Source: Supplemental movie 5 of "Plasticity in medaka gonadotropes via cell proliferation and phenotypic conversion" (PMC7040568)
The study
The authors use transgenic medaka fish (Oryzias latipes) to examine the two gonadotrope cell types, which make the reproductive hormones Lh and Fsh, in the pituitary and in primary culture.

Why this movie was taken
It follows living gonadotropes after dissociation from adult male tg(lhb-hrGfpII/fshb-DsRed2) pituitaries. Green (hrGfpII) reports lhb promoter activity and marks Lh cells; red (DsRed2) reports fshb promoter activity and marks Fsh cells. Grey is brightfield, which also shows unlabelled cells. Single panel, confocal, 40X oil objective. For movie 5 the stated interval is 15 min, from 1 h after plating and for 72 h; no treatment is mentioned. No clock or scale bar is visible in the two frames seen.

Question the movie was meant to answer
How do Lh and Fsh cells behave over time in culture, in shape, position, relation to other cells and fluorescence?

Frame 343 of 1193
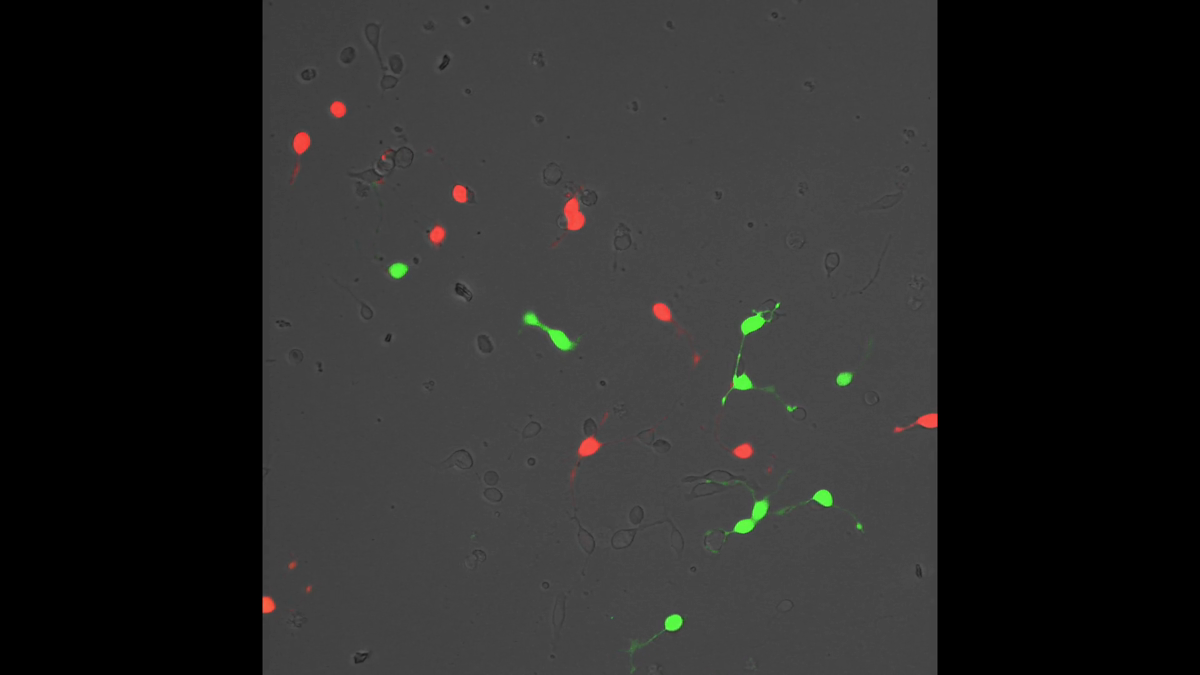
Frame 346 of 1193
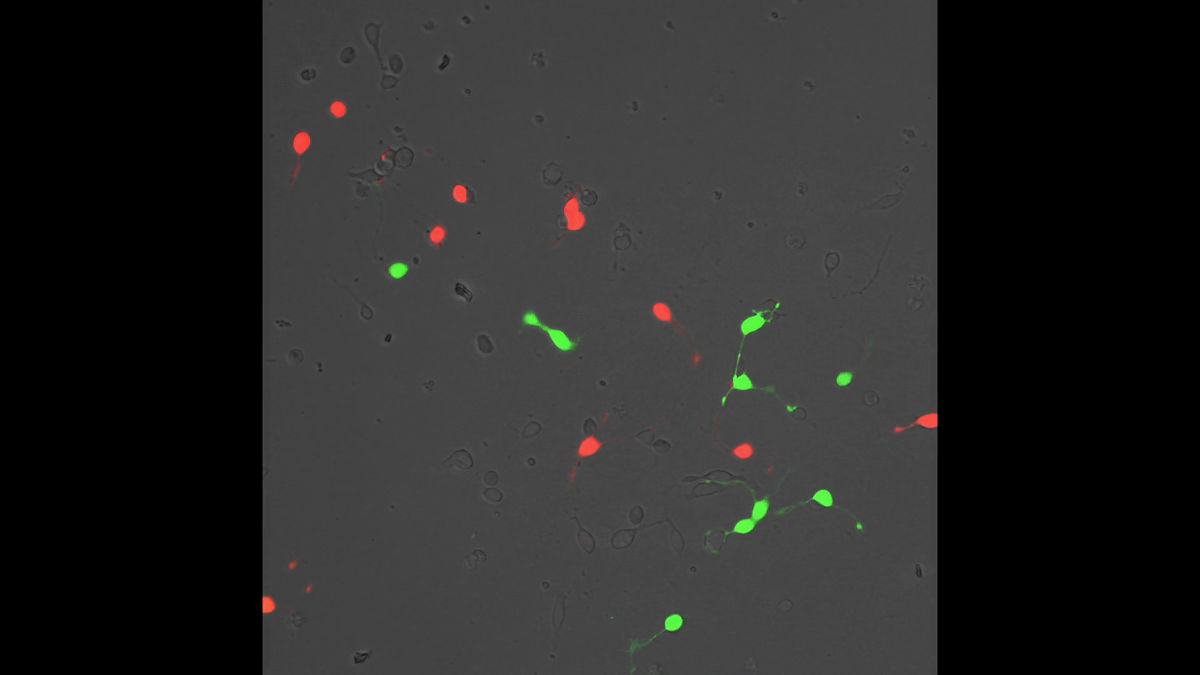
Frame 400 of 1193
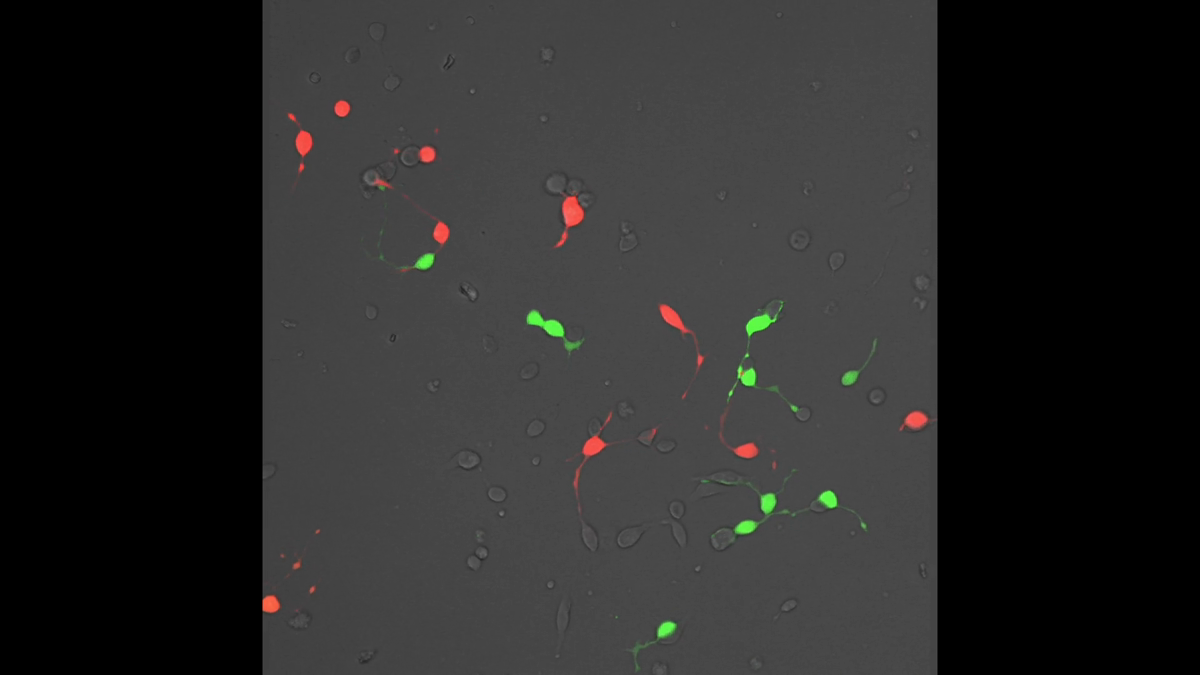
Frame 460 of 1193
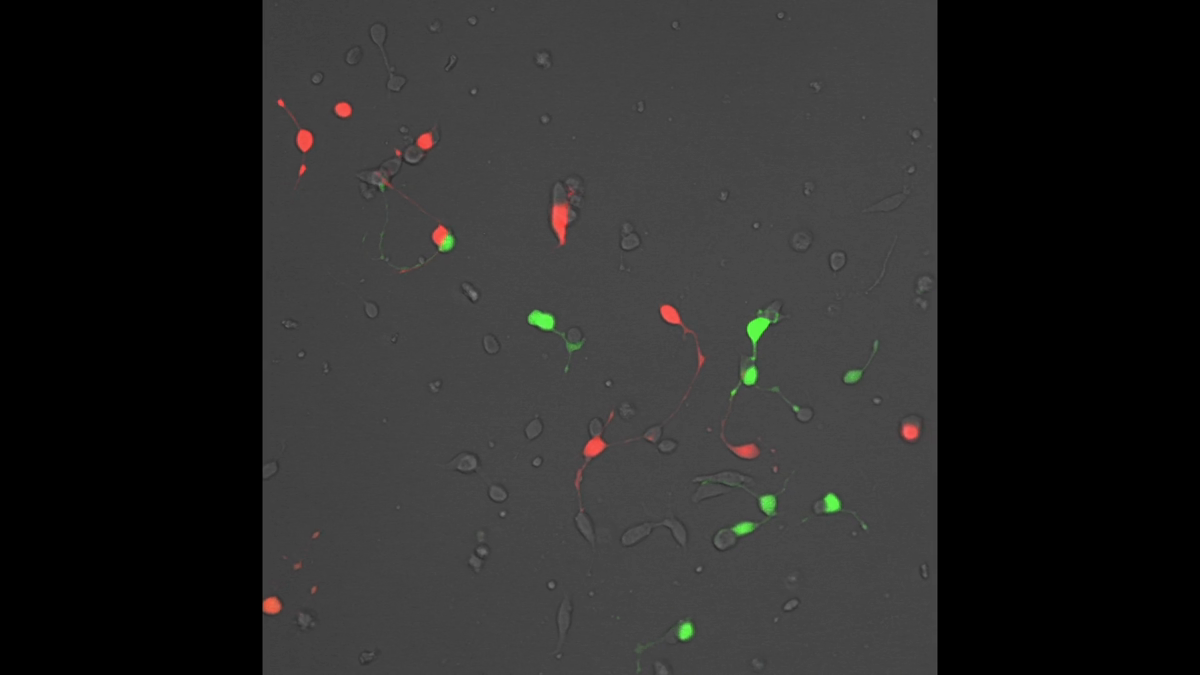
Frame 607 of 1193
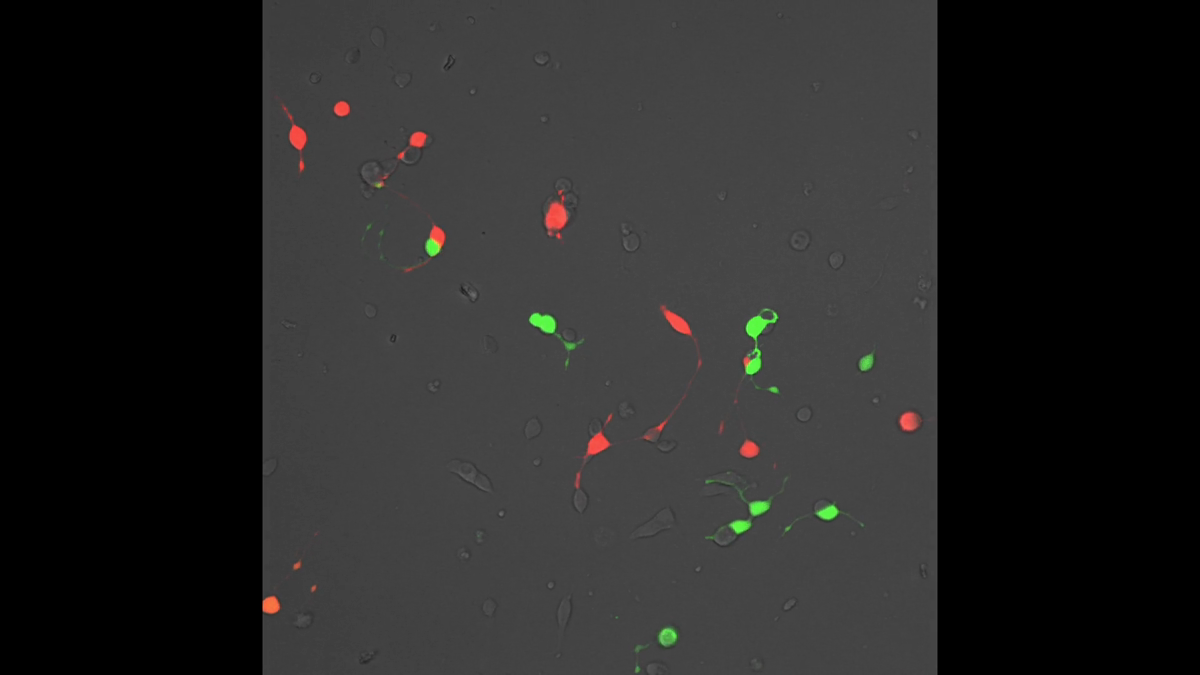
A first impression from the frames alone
A long-lasting Fsh-Lh link stays slack for most of the movie, then the Fsh body pulls in quickly after a side process is lost. Seen: the Fsh arm reaches the Lh partner by about frame 341, yet the Fsh body stays near its place for more than 700 frames. A side process with a foot is present at 987-988 and a short remnant at 1055. It is gone at 1075, when the body is spindle-shaped along the arm, and between 1089 and 1114 the body covers most of the arm and reaches the Lh cells, leaving a foot behind. Inference: the contact may carry tension for a long time, with body movement gated by loss of competing anchors rather than by making contact. This differs from the published medaka Lh-Lh bridges cited in the notes, which tightened soon after contact.

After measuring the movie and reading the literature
Linked Fsh cell stalls, then jumps to partners
In one culture a red Fsh cell stayed almost in place long after its arm reached green Lh cells, then slid along the arm to join them; five of six losses of a side attachment did not set it free, although its two largest lurches came without a side process.

The causal claim cannot be tested here: nothing was cut or inhibited and no force was measured. What follows is one Fsh cell and one final move.

The cell touches an Lh partner early, creeps about 8 px over hundreds of frames, then covers about 73 px in seven images (1087-1107) to join the Lh pair, leaving a foot and tail. This part of the finding holds against five drift references.

The link is not slack for most of the movie. It is bowed until about 517, then straightens at 521-525 when the arm leaves its bend, and looks straight for about 540 frames.

Side-process loss is not one event. I count six losses of attachment (521-525, about 835, 973, 1009, 1033, 1065); one of six precedes a lasting move, and even then the body first fell back. I count six forward lurches between 820 and 1086; three of six occur with the side process present. So its loss is neither sufficient nor required for small movement. Against my reading, the two largest lurches and the final move all lack it, and the body sits 2-3 px further forward when it is absent (circular-shift p = 0.027, the lowest possible with 36 shifts). With zero lag, cause and consequence cannot be separated. A role as one of several restraints remains open.

At 1063-1071 the Fsh arm thickens, the Lh pair shifts about 19 px toward the Fsh cell, an Lh process reaches the Fsh body and the side process vanishes together; the Lh pair later returns. This looks like pulling between two cells, but it is clear in one of six lurches, small in two, about zero in one and reversed in two. I therefore no longer claim repeated two-sided pulling. Reeling-in by the Lh process is a live rival.

One other Fsh-Lh group in this field stalls and then jumps. Other movies give no match.

The source paper prints this same field. Fig. 5J shows the curved arm and 5K (72 h) the straight arm with the cells still apart, uncommented; the jump comes later. Panel K fits 15 min per image, panel J does not. The caption says females, the movie legend males.

Nearest known: Lh-Lh bridges that straighten in a median 12 min, half of 16 closing in 17 h, so unclosed bridges are already known. Stop-and-go soma movement with release of soma adhesion is established in neurons. This is a heterotypic case of a known kind, n = 1.

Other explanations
A. Side-process loss gates or restrains the large move (first reader), about 25%. FOR: 2 of 2 largest lurches and the final move occur without it; association p = 0.027. AGAINST: not sufficient in 5 of 6 losses; 3 of 6 lurches happen with it present; the last loss falls in the same image as arm thickening and the Lh shift, so it may be a consequence. A weak form (one restraint among several) fits. The needed cutting test cannot be run.

B. The Lh process reaches the Fsh body and reels it in, about 20%. FOR: reaches the soma at about 1069 and stays near its leading end to about 1101. AGAINST: 1 event; the red arm thickens at the same time or before; an Lh process partway down at 681-763 gave no move, but it did not reach the soma. Overlap in projection is not contact.

C. Drift, focus or display artefact, under 3%. Five references agree on the 1017 and 1077 lurches within 1-2 px; the 73 px move is far larger. Smaller lurches vary by up to about 4 px between references. Brief zero-anchor readings could partly be focus, as faint processes fade at about 205-343.

D. Independent wandering, about 2%. The path follows the arm to the contact.

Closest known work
PMC7842944 (opened), nearest: medaka Lh-Lh bridges. Same: contact by extension, straightening, somas drawn together. Differs: median straightening 12 min against roughly 70-85 images here. Only 50% of 16 bridges closed in 17 h, so lasting open bridges are not exceptional. Heterotypic clustering is mentioned but not analysed in detail. Left as new: one timed Fsh-Lh case with late straightening, reversible lurches, rear tether and one two-sided displacement.

PMC7040568 (source, opened): same cells in Fig. 5I-K; no kinetics in passages read.

PMC7490296 (opened): review; leading-process tension plus lowered soma adhesion moves neuronal somas stop-and-go. Same mechanics, other cell type.

PMC3062553 (opened): soma movement needs adhesion release; swelling of the leading process precedes it. Neurons.

PMC11790904 (opened, abstract-level passages): leading-process extension raises membrane tension and activates rear actomyosin. Neurons.

PMC4815020 (not opened, abstract): teleost FSH cells touch by processes; no movement in the abstract.

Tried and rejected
- Earlier claim of a smaller two-sided pull at 1009-1017: withdrawn as such. Lh centroid shift is only +2.2 px against a pre-lurch median; arm brightening (5-fold) stands.
- First Lh-tip track locked on the static foot; replaced, checked by eye. Values before about 900 unreliable.
- First attempt at extra drift references returned no data; repeated with right seeds.
- Steady shortening: rejected; complete immobility: also rejected (8 px creep).
- Continuous coupling of soma and Lh position before 1060: weak, r = 0.34.
- Anchor leading the move: no useful lead, lag peak zero.
- Upper-left group: no clear prior loss of its tail, which moved with it.
- Other linked pairs in the field were not counted systematically, so no frequency is given.
- Searches 16-18, 21-23, 28, 31 found no gonadotrope report of side-process-gated movement.

